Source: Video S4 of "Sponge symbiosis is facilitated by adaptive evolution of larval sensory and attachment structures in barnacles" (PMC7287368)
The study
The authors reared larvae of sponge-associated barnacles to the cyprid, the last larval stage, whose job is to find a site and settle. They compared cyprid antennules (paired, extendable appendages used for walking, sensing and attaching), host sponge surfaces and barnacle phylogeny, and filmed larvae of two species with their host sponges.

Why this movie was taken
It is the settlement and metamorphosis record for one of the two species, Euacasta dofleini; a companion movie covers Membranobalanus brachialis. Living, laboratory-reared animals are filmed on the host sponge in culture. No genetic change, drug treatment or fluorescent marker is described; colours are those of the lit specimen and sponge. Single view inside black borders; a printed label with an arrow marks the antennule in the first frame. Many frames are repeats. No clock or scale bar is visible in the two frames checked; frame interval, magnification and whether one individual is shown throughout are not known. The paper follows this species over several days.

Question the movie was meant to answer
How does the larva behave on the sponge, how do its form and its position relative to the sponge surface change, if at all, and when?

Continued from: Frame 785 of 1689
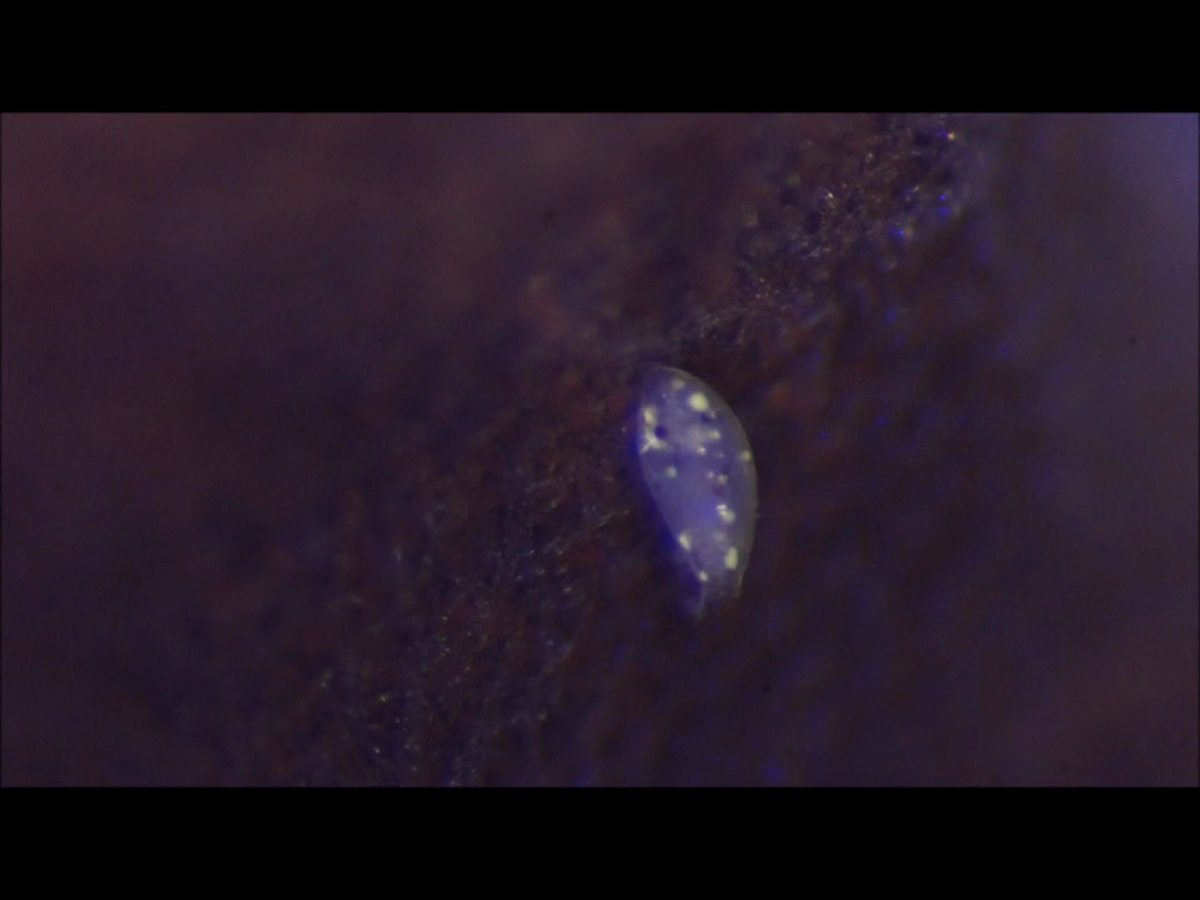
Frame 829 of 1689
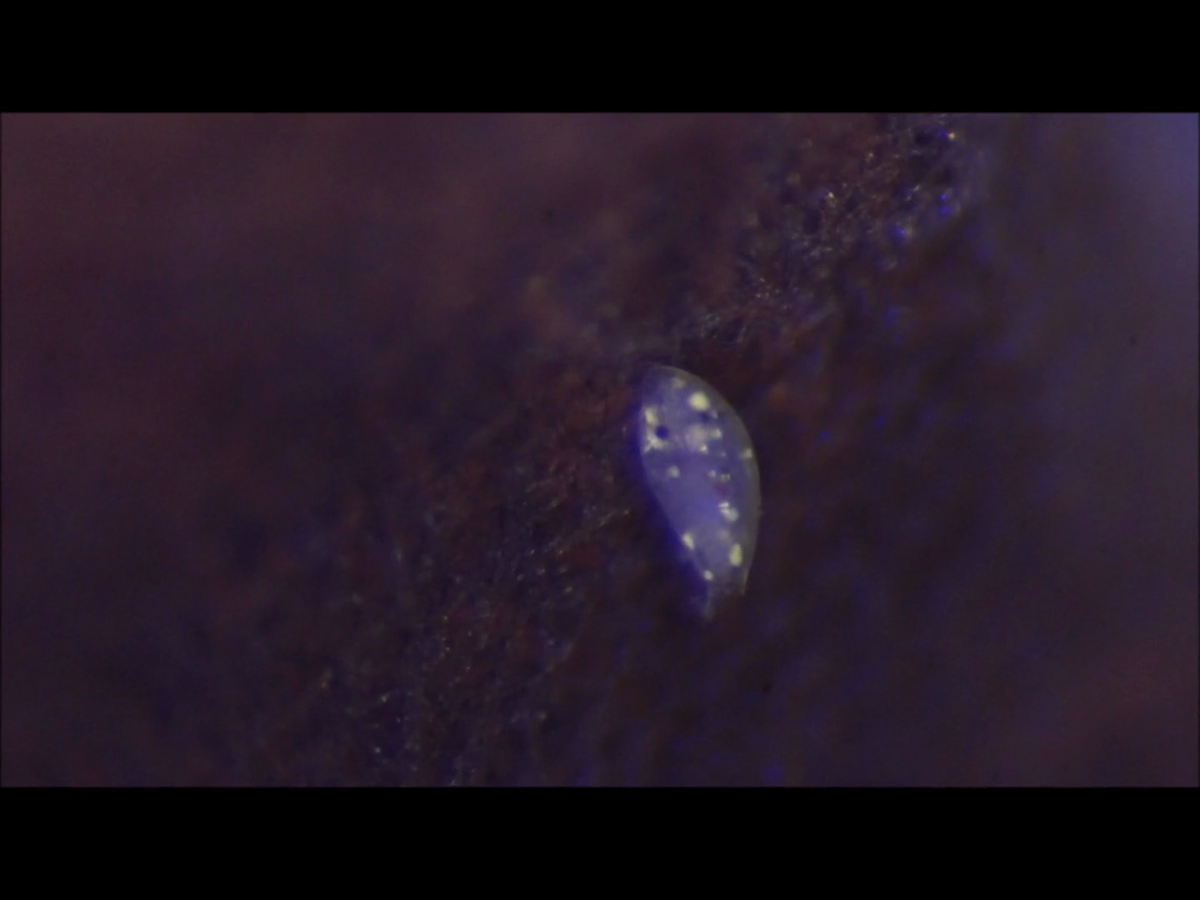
The cyprid remains held at its front end and makes a fourth swing, of the same kind as the earlier three. After a brief, weak extension of the rear limbs near the start, the rear bright bodies and tapered end move slowly out from the sponge by about 6% of carapace length, then begin to fall back in the last few frames. The front moves hardly at all, the eye a little and the rear most, with the sponge still, so this is again a pivot about a frontal contact and not a step to a new site.

The repeated slow rise, with limb kicks, points to the animal's own muscles, in the thorax or the hidden antennules, more than to a passing current. Such play is compatible with temporary grip or with cement that fixes only the antennular tips. The carapace keeps its cyprid form outside the sponge, with no visible sinking or metamorphosis.

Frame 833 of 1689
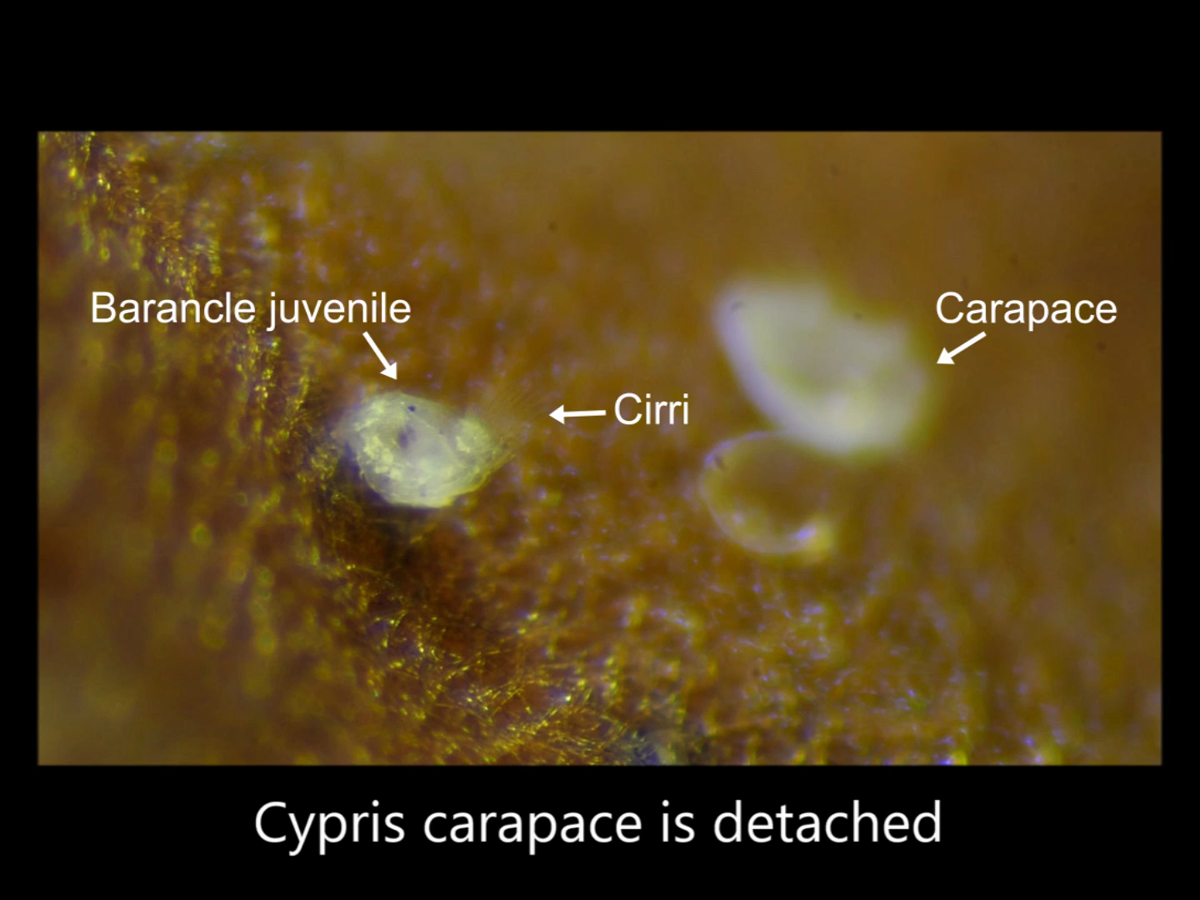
The barnacle has metamorphosed: a compact, rounded juvenile now sits on the sponge, and the labelled cypris carapace lies apart from it as an empty shell. The movie cuts here, so neither the moult nor its duration was filmed, and individual identity is not certain. A thin, clear, curved piece beside the carapace may be another part of the cast cuticle, but it is unlabelled.

In other barnacles, the epidermis withdraws from the larval cuticle, tissues are remodelled, and the swimming limbs become cirri, the feathery feeding limbs. Here a faint fan of cirri projects from the juvenile, away from the nearby sponge ridge, suggesting an opening toward the water, although one view cannot show active feeding. Keeping its place while losing the carapace would require a lasting hold, probably cement, which is not visible. The juvenile borders a dark hollow in the sponge, but its outline remains largely exposed, so embedding or tissue overgrowth is not yet demonstrated.

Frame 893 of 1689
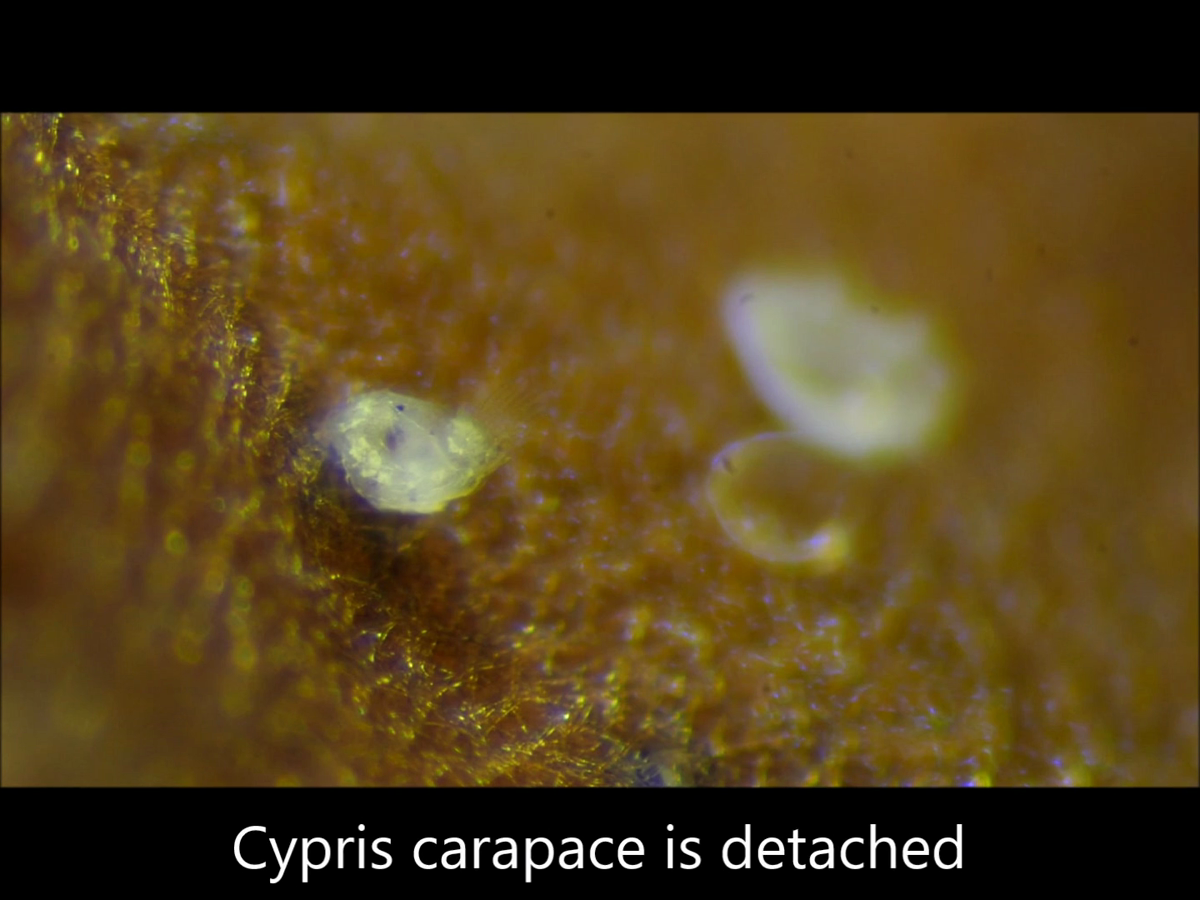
The juvenile and its cast carapace have not visibly changed. The whole view is slightly enlarged, so the juvenile's apparent size gain is not growth: its spacing from the carapace and from the sponge ridge scales by the same amount. The cirri keep the same faint, spread fan with no visible beat, and neither the carapace nor the thin clear piece drifts relative to the sponge. This is probably a held image, so the stillness cannot show whether the cirri are feeding or how firmly the juvenile is attached.

The juvenile still lies beside the dark hollow with most of its outline exposed, and no sponge tissue has visibly advanced over it. In this view, the body has been remodelled before any clear embedding. Whether the juvenile later sinks in or the sponge grows around it needs a later view.

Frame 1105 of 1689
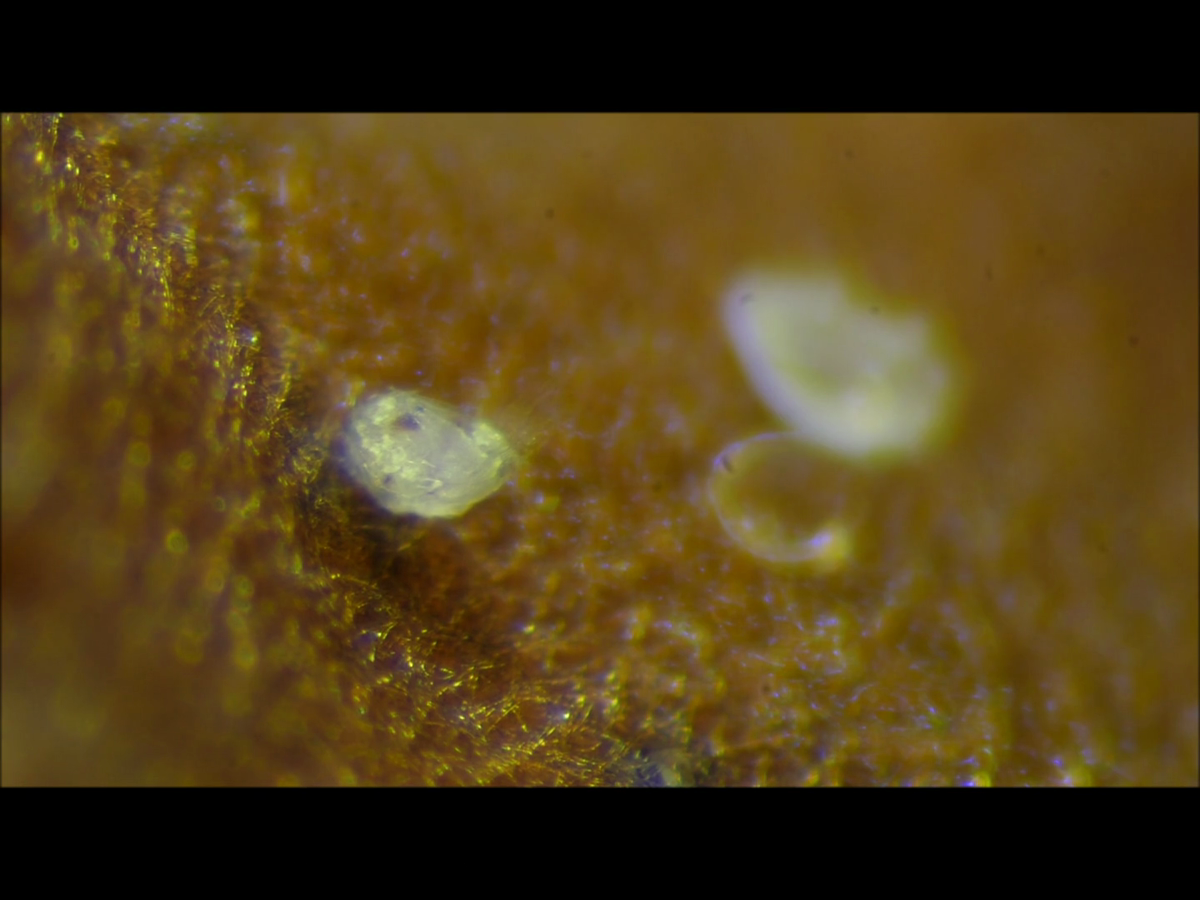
The juvenile is alive and rocks on a flexible hold. Its body first rolls and shifts by about an eighth of its length away from the sponge ridge, then swings nearly halfway back, and then returns to the outer pose, where it stays quiet for the rest of the interval. The dark internal spots and bright bodies change their arrangement as it turns, so this is a change of pose, not growth. The cast carapace and clear piece stay still, as does the sponge, which argues against a current or sponge contraction and for the juvenile's own muscles.

The faint cirral fan is clear in the starting pose, fades as the body rolls out, sharpens during the part-return and fades again, so tilt and focus explain most of its coming and going and cirral withdrawal is not shown. In another barnacle the fresh juvenile is a soft, thin-skinned bag held only by the small blob of larval cement, and it makes just such swinging and rotating movements (PMC3364257). That probably holds here, though the attachment point is hidden. The outline remains exposed, with no sinking or tissue overgrowth yet.

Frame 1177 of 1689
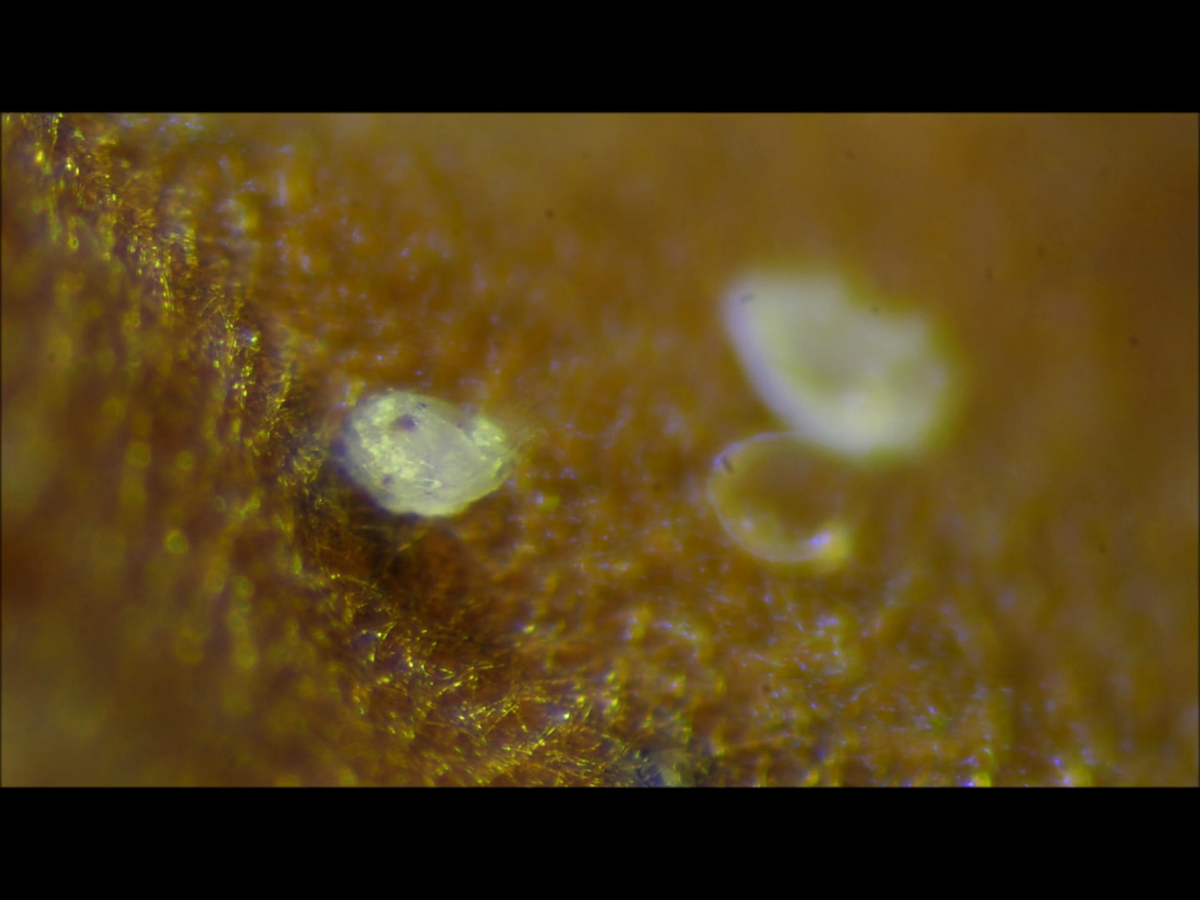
The juvenile has settled into its new pose and moves mainly at its cirral end. Its outline, dark spots and most bright bodies keep their positions against the sponge, so the earlier roll was a brief shift rather than the start of continued turning or sinking. The faint fan of cirri varies in clarity from moment to moment and is a little easier to see now, while curved marks inside the body also change slightly. With the body, sponge and cast carapace all steady, this probably reflects small movements of the limbs and thorax, although the fan is so faint that slight tilting of the cirri in and out of focus would look similar.

In other barnacles, thoracic muscles and blood pressure extend the cirri to catch food and move water. Here no full stroke or regular rhythm can be followed, so feeding remains unproven. The sponge has not visibly advanced over the exposed juvenile, and neither growth nor shell plates are evident.

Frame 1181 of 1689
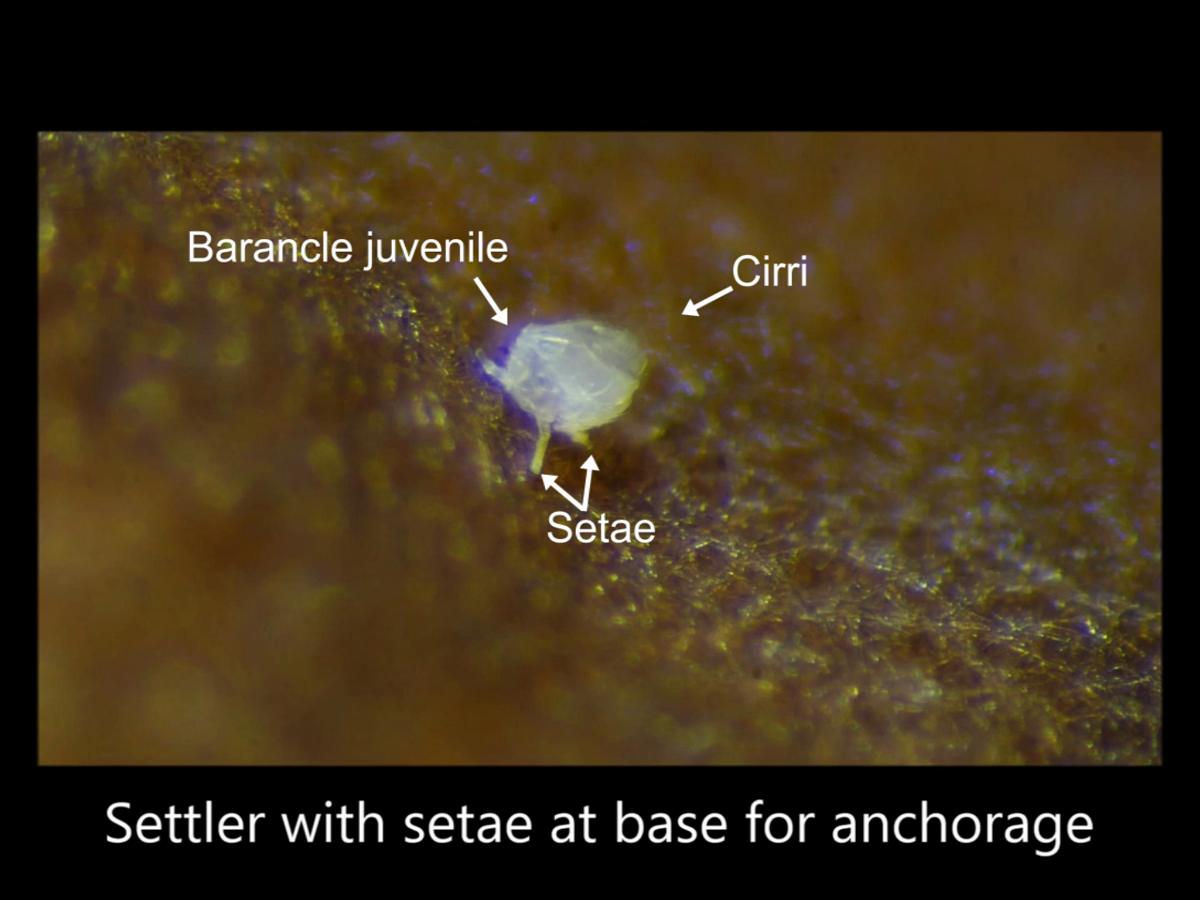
The juvenile now shows outgrowths at its base that could hold it in soft, living sponge. The movie cuts to a later or different view, so their formation was not filmed and the elapsed time is unknown. A stout, rod-like projection and a shorter one, labelled setae, reach from the basal side toward the sponge, and a third, unlabelled process points toward the ridge. Setae are cuticular outgrowths made by epidermal cells; here they could catch in tissue or fibres and resist being pulled out. Anchorage is the caption's interpretation, since no load or penetration is visible, and the stout rod could include an old antennule.

This widens my earlier suggestion of a single cemented point: basal setae may add to any cement. The body looks paler and more angular, with internal dark spots less distinct, and its lines could be folds or early plate edges. The labelled cirri are barely visible on the opposite side, toward the water. Most of the outline is still exposed, without clear overgrowth.

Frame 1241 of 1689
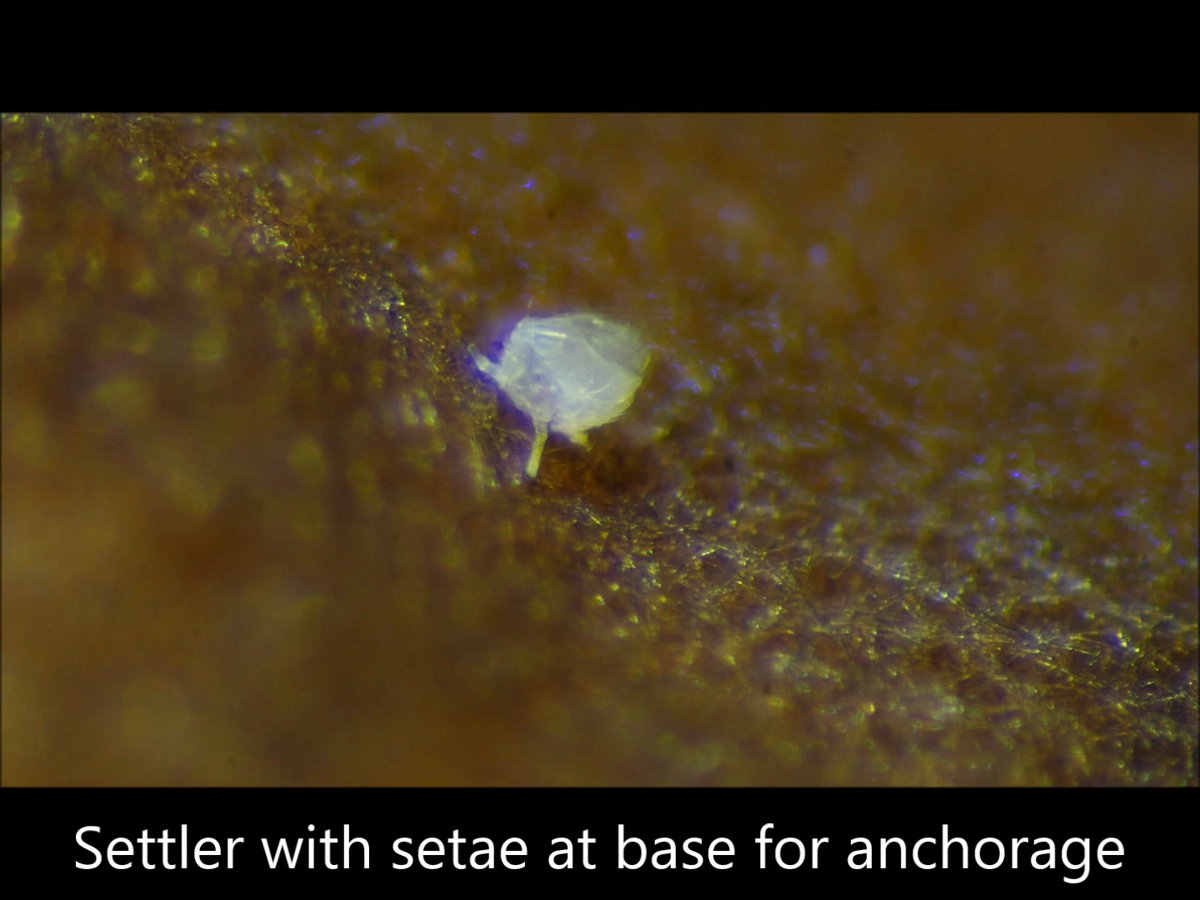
The juvenile has not visibly changed. The view is slightly enlarged and the labels are gone, but the body, its three projections and the nearby sponge all scale together, so this is not growth. It is probably a held image again, so the stillness cannot test how firmly the animal is anchored.

With the labels gone, the stout rod can be followed from the base to a blunt end at the edge of the dark hollow. Its far end is still visible rather than clearly buried, so this view does not show it gripping or piercing sponge tissue. Anchorage remains a plausible function drawn from the caption. No cirral fan can be made out where it was labelled; the cirri may be withdrawn, or too thin and out of focus to see. The sponge has not visibly advanced over the body, so the juvenile still sits largely exposed after metamorphosis.

